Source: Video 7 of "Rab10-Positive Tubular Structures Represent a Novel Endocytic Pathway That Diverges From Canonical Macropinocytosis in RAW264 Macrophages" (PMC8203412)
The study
The authors use light to switch a photoactivatable Rac1 (PA-Rac1) on and off in living RAW264 macrophages, a mouse cell line, and follow fluorescently tagged proteins. Blue light activates PA-Rac1; turning the light off deactivates it. Their earlier work showed that activation causes surface ruffling and unclosed macropinocytic cups, which they call premacropinosomes.

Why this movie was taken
EHBP1 is a known effector of the small GTPase Rab10 in endocytic recycling in C. elegans, so the authors looked at both proteins in the same cell during PA-Rac1 ON-OFF cycling. Three panels show the same field: left, EGFP-EHBP1 (green); middle, mCherry-Rab10 (red); right, the merge, where overlap of green and red looks yellow. PA-Rac1 itself is not displayed. No drug treatment is mentioned. Playback is ×80 real speed; no clock is printed and the frame interval for this movie is not stated. Scale bar 10 µm.

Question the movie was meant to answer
Where are EHBP1 and Rab10 in the cell during Rac1 ON-OFF cycling, and how do their distributions compare over time?

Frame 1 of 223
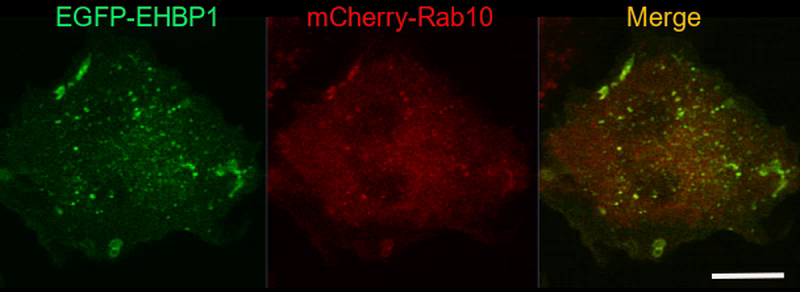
This RAW264 macrophage is caught with EHBP1 already concentrated on membranes, both at its edge and inside. Macrophages drink fluid by macropinocytosis: active Rac1 drives actin assembly that raises ruffles, the ruffles curve into cups, and the cups normally close into vesicles. Earlier work by these authors showed that sustained PA-Rac1 activity stalls cups as unclosed premacropinosomes, and that switching it off releases this block. Rab10, when GTP-bound, sits on membranes and recruits effectors. EHBP1 is one such effector in worm endocytic recycling and can link Rabs to actin and EHD proteins, so the test is whether the two share membranes as Rac1 cycles.

Here EHBP1 marks many small puncta, probably endosomal, and folded or ring-like structures at the margin that look like ruffles or small cups. Rab10 is mostly diffuse through the cytoplasm, sparing two rounded areas that are probably nuclei, but it is weakly enriched on the same marginal structures. The brightest EHBP1 puncta nearly all carry a Rab10 spot as well; on the fainter ones Rab10 cannot be told apart from the haze, so sharing there is undecided. The broad, thin margin shows no large cups. The light state is not marked, and the blue light that excites EGFP could itself activate some PA-Rac1, so this is not a certain Rac1-off baseline.

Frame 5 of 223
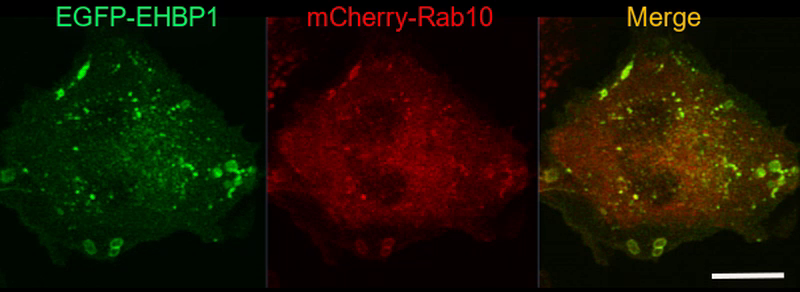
The macrophage is forming new cup-sized membrane compartments at its margin, and EHBP1 marks them as soon as they can be recognised. On the right flank, a folded patch rounds up into distinct EHBP1 bodies and rings. At the lower margin, a new EHBP1 ring appears beside an existing pair, faint at frame 2 and clear by frame 5. Rab10 outlines the lower rings faintly and the flank structure more patchily, so the two proteins share these membranes from an early stage. Rac1-driven ruffles curling into cups would produce such rings, but a single optical plane cannot tell an open cup from a sealed vesicle, and the light state is still unmarked.

Most internal EHBP1 puncta hold their positions, and the brightest again carry Rab10 spots. The two proteins therefore also meet on small, probably endosomal membranes, not only at forming cups. Rab10 brightens throughout the cytoplasm rather than only at the rings. That argues against a shift from cytosol to membrane; a small change in focus or detection is likelier.

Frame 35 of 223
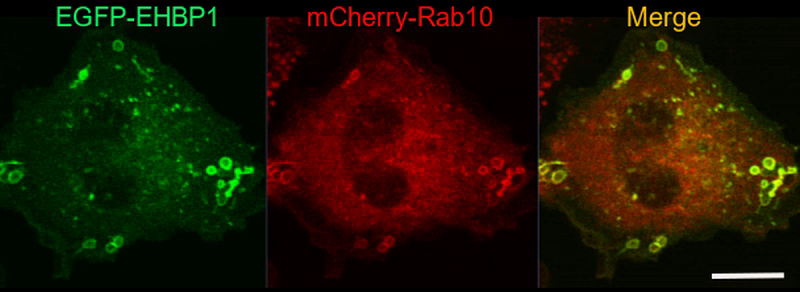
The macrophage is building up a peripheral set of cup-like compartments, and EHBP1 and Rab10 now accumulate on the same ones. In the cluster at the right flank, irregular EHBP1-coated folds round into sharper, brighter rings by about frame 20, and Rab10 outlines them more distinctly. A new EHBP1 ring emerges at the upper tip around frame 15 and strengthens in place, while Rab10 there stays faint. Late on, a larger, thin-walled loop forms beside the flank cluster. Most rings persist at the margin, which fits stalled premacropinosomes under active Rac1, although the light state is unmarked. One ring on the upper-right flank vanishes by frame 20, so not all are stable.

Internal EHBP1 puncta become fewer and dimmer as the rings brighten. EHBP1 may be moving from this pool to the cups, but the nuclei also become sharper, so a focal shift away from puncta near the cell base is an equally good explanation.

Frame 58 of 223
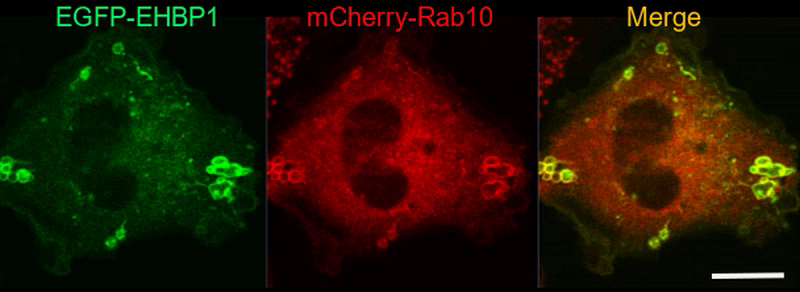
The macrophage keeps adding cups and packing them together, and the first membrane tubules begin to leave them. On the left flank, the few rings become a tight cluster by about frame 47, with Rab10 tracing several shared walls. On the right flank, the thin-walled loop thickens its coat of both proteins and joins a crowded cluster. A second, larger thin-walled loop appears outside it at the margin by frame 58. This persistence at the margin still fits stalled premacropinosomes under active Rac1. The match is not exact: one left-flank compartment is filled with EHBP1 at frame 58 while Rab10 mainly outlines it.

At the lower margin, one ring fades from both channels by about frame 50. The remaining pair contracts and, from about frame 43, carries a thin EHBP1-positive tail pointing inward, with faint Rab10. By frame 58 a similar fine strand runs inward from the right-flank cup formed by the first loop. Two cups doing this makes drawn-out tubules likelier than folds seen edge-on.

Internal EHBP1 puncta keep thinning while the nuclei become larger and sharper, which now favours a focal shift over transfer of EHBP1 to the cups.

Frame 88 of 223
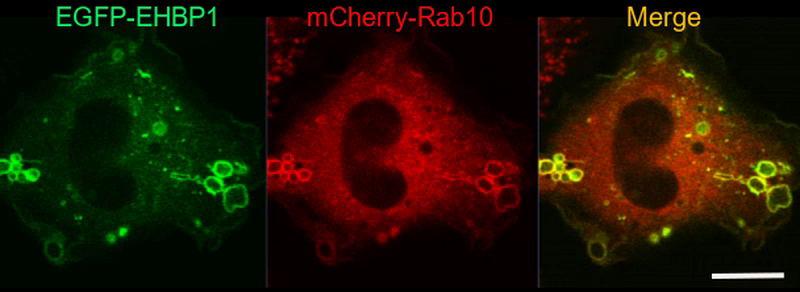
The cups are now sending long membrane tubules into the cell, and EHBP1 and Rab10 line them together. The right-flank strand lengthens, appears forked by frame 73 and reaches about 8 µm toward the nucleus by frame 77; by frame 88 it is shorter and looks doubled. A thinner strand, about 3 µm long, leaves the left-flank cluster by frame 80 and is still there at frame 88, with faint Rab10. The lower-margin tail is gone by frame 73, leaving two compact bodies. Motors could draw these tubules along microtubules: no tracks are labelled here, but a companion movie from the same study shows Rab10 tubules running along them.

The right-flank cups round up, and the outer loop that appeared around frame 58 gains EHBP1. At the lower-left margin another large ring forms, gaining EHBP1 and Rab10 in step, so neither protein visibly arrives first. Meanwhile an EHBP1-positive ring emerges deep in the cytoplasm with almost no Rab10 enrichment, so the match is not complete. It may be an internalised vesicle, but its entry is not seen.

Ruffle-like folds run along the upper and right margins, which fits active Rac1. The two presumed nuclei have joined into one kidney-shaped profile, probably a single indented nucleus.

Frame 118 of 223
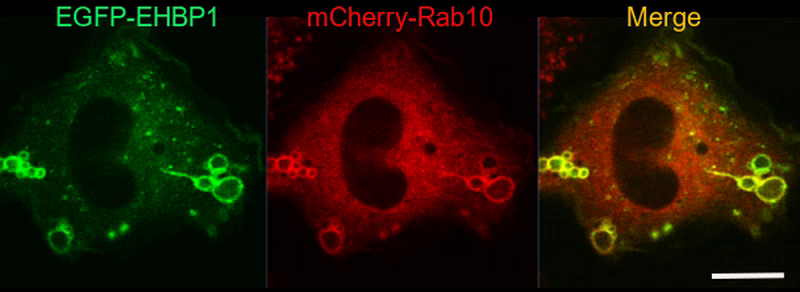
The macrophage keeps its cups at the margin while repeatedly drawing membrane from one of them into a tubule. The doubled tubule resolves into a single long strand by frame 98, shortens by about frame 108 and is long again by frame 118. Its parent cup tapers toward the strand, a sign of inward pull, probably by motors opposed by membrane tension. EHBP1 lines the tubule strongly and Rab10 more faintly. Worm EHBP1 acts in tubular recycling, so the tubule could return membrane, but no pinching off is seen.

The large neighbouring cup changes from a lobed outline to a nearly circular one, as if swelling or losing its folds; this alone does not show that it has sealed. At the lower-left margin, small compartments bud or gather on the large ring from about frame 103, and both proteins brighten there.

The deep EHBP1 ring fades by frame 98, so it either lost EHBP1 or left focus. With the flank clusters intact, there is still no clear sign of Rac1 switch-off.

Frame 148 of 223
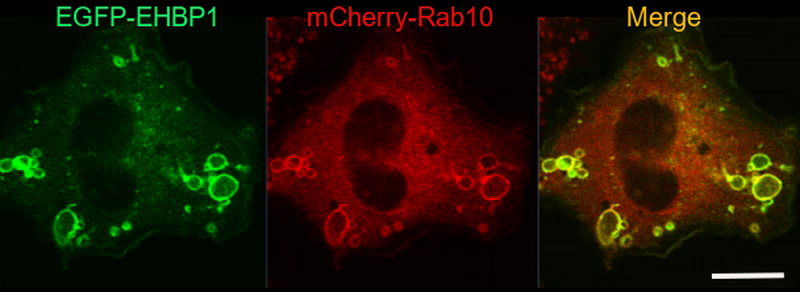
Another large cup now draws out a tubule, so tubulation is a recurring behaviour of these compartments at every part of the margin where they gather. At the lower-left margin, short sprouts at about frame 125 give way to a thin strand about 4 µm long, running from the large cup toward the nucleus at frame 133; it shortens by frame 138 and is a small hook by frame 148. Rab10 is relatively stronger here than in the right-flank tubule, which meanwhile retracts to a stub. Both are probably pulled by motors and recoil when the pull fails; neither visibly sheds a vesicle.

The lower-left cup also enlarges into an oval as most of the small compartments on it become indistinct around frame 133. They may have fused with it, though focus is drifting: the nucleus again appears as two lobes, as an indented nucleus would.

At the upper tip, an EHBP1 ring sharpens from frame 133, with faint Rab10. A dark vacuole near the nucleus lacks a clear coat of either protein, so not every vacuole recruits them. The coated flank cups persist and ruffle-like folds still line the margin, with no clear sign of Rac1 switch-off.

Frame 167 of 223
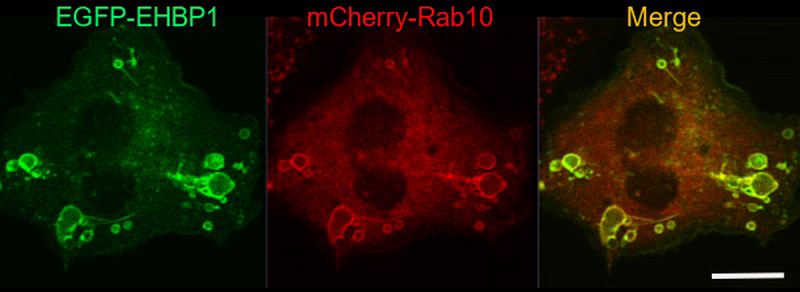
Cups at several separate sites now hold tubules at the same time, where earlier ones came and went one or two at a time. The small EHBP1 ring at the upper tip grows a fine inward tail from about frame 152. The lower-left cup sends out a new strand by frame 159, which reaches the two small rings and then extends beneath the nucleus by frame 167. On the right flank, the tapering cup is drawn out into a branched, inward-pointing bundle, so its rounded form is largely lost. EHBP1 lines all of these; Rab10 is clear on the lower-left strand and right-flank bundle and faint on the upper tail.

This overlap could follow Rac1 switch-off, as cortical actin relaxes and motors gain the upper hand. But the starts are staggered, ruffle-like folds remain at the upper-right margin, the light state is unmarked and a focal shift could also reveal more tubules. The left-flank cluster reduces to one prominent ring with smaller bodies, by fusion, dispersal or loss of focus. EHBP1 fills the upper right-flank ring, as if its cap were in focus or it had collapsed.

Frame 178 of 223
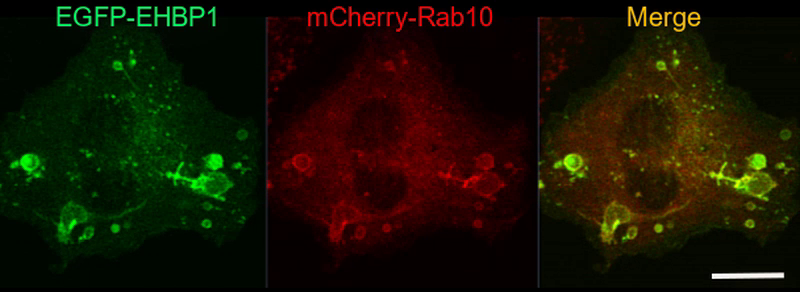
The macrophage keeps its cup-derived tubules extended, and they now visibly reshape a parent cup. At frame 170 the lower-left cup sends a second strand outward, opposite the one beneath the nucleus, and its smooth oval is drawn into corners where strands leave. This is what tension from several pulls would do, and it happens with almost no change in how the nucleus looks, so focus alone is a poor explanation. The inner strand reaches about 8 µm by frame 174. On the right flank, the loose bundle resolves into a trunk with short side branches near its inner end. Several motors pulling along different tracks could produce this, though no tracks are visible. Rab10 marks the strands as well as EHBP1, and no tubule visibly pinches off.

EHBP1 puncta, most of the brightest again with Rab10, reappear throughout the cytoplasm as the nuclear outlines blur. This fits focus moving toward the cell base, and strengthens the view that puncta were lost from focus rather than spent on cups. The ruffle-like fold at the upper-right margin is gone by about frame 174, which would fit Rac1 switching off, but the same focal shift could hide it. Rab10's fading on cups and in the cytoplasm is likewise not clear evidence of release.

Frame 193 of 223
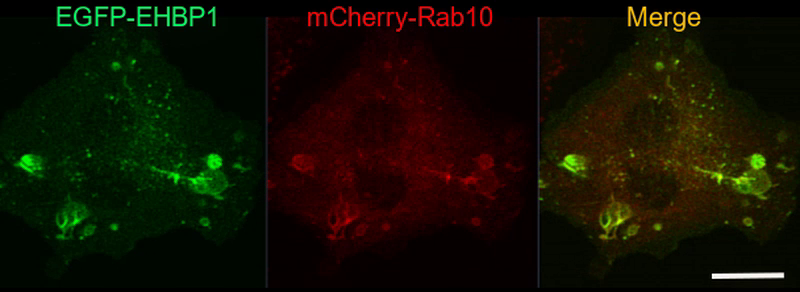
The macrophage's cups are changing shape, from smooth rings into folded, streaked membranes that still carry both proteins. The lower-left cup breaks up into finger-like strands from about frame 181, and the left-flank ring becomes a striped patch by frame 193. Rab10 follows the lower-left strands clearly. Cups losing fluid or membrane would crumple like this, possibly after Rac1 switch-off. EHBP1 and Rab10 signals both fall across the cell, yet the nuclear outline and the number of puncta hardly change, so a further focal shift is not an obvious cause. A single plane could still be grazing folded undersides.

Tubules are also remodelled. On the right flank, the side branches shrink to a bright node, and by frame 193 a thin strand reaches farther inward beyond it, as if one pull has come to dominate. The lower-left tubule beneath the nucleus shortens and fades by about frame 191. From about frame 185 the upper tail loses visible contact with its ring, and by frame 193 it is a short, curved piece with faint Rab10. This is the best hint so far of scission, though an out-of-focus link could remain.

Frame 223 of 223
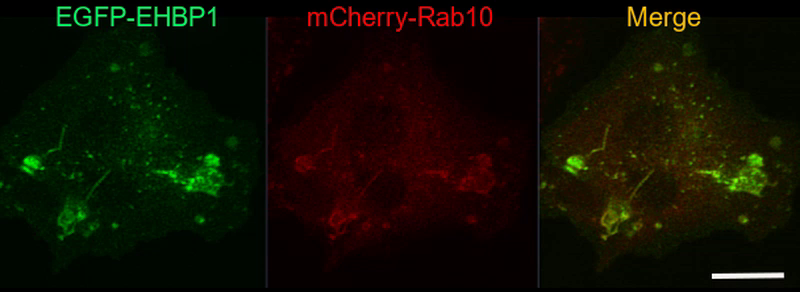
The macrophage draws tubules again from two clusters that had lost their earlier ones. The lower-left cup extends a short strand by frame 204 that reaches the nucleus by frame 212 and then stays extended. The left-flank compartment shows a faint, short strand at frames 197–204 and a clear, longer one by frame 212; by frame 223 this is longer still and sharply bent, as if motors had followed tracks in different directions. EHBP1 lines both and Rab10 follows. Renewed growth at old sites suggests that a cup can tubulate more than once.

On the right flank, the cup turns from an outlined wall into a patchy, crumpled mass from about frame 200, while its bright node spreads out along the tubule. Shrinkage with membrane removal could do this, though a plane grazing its folds could too. The upper tail breaks into faint pieces, leaving scission there unproven.

Both proteins' signals sink to about frame 208 and partly recover together in one step at frame 212, so this dimming does not show Rab10 leaving membranes. EHBP1 and Rab10 thus end together on cups and tubules and on most of the brighter internal puncta. Without a light marker, none of these changes can be assigned to Rac1 switching.

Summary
In macrophages, Rac1-driven actin folds ruffles into cups that normally close into macropinosomes. Sustained PA-Rac1 activity is known from the authors' earlier work to stall them as unclosed premacropinosomes. Here, EHBP1 starts on marginal folds, a few rings and many internal puncta, with Rab10 mostly diffuse but present on the brightest of these (frame 1). By frames 35–58, coated compartments cluster on both flanks and carry both proteins.

Tubules then leave cups at one site after another: the lower-margin pair (from about frame 43), the right flank (from frame 58, about 8 µm long by frame 77), the left flank (frames 80–99) and the lower-left cup (frame 133). Several sites hold tubules at once by frames 167–178, when the lower-left cup is drawn into corners by two opposite strands. The lower-left and left-flank cups tubulate again by frames 212–223. Cups look crumpled from frames 181–223, after the main focal shift has levelled off, so real shrinkage or folding is likely, though one plane cannot prove it. No tubule is clearly cut free, and whether any cup seals cannot be judged.

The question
The movie answers this partly. EHBP1 and Rab10 clearly share peripheral cups (frames 58, 118) and their tubules (frames 118, 178, 223). They build up on new cups in step, with no reliable order of arrival (frames 58–88). Most of the brighter internal puncta also carry both (frames 1, 178, 223); on fainter ones this is undecided. EHBP1 usually stands out more, although different tags and expression levels prevent comparing amounts. Overlap is incomplete: one deep EHBP1 ring has almost no Rab10 (frames 84–88), while Rab10 also has a diffuse cytoplasmic pool. The dependence on Rac1 ON-OFF cycling is not resolved. Ruffle-like marginal folds, visible around frames 73–167, are gone by about frame 174, which would fit switch-off, but light states are unmarked and focus shifts over the same frames. Co-localisation also does not show that Rab10 recruits EHBP1, although in epithelial cells Rab10 knockdown reduces EHBP1 on tubules (PMC8339009).

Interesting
1. Cups repeatedly extend tubules that shorten, regrow and branch (frames 58–118, 133–178, 212–223). Motors may pull against membrane tension, perhaps to return membrane. The tubules are certain and a companion movie shows Rab10 tubules along microtubules; the motor and function are guesses. Inhibit dynein or kinesin while imaging EHBP1, and follow a recycling cargo.

2. A deep EHBP1 ring shows almost no Rab10 while cups and bright puncta carry both (frames 84–88). Another Rab may hold EHBP1 there: EHBP1 binds several Rab8-family members (PMC5026484), and a companion movie shows Rab8a with Rab10 on cups and tubules. I am confident in the mismatch but not the cause, as it is one short-lived ring. Image EHBP1 with Rab8a and Rab10 together, and test Rab10-knockout cells.

3. A dark vacuole near the nucleus lacks a clear coat while cups are strongly coated (frame 118), and cups crumple during later tubulation (frames 181–223). The vacuole may be a conventional macropinosome, which the authors' captions describe as Rab10-negative. In closed macropinosomes, water loss wrinkles the membrane and promotes tubules (PMC9630563); whether these cups drain similarly is speculative. Pulse fluid dextran, add a plasma-membrane marker, and take fast z-stacks with marked light periods.

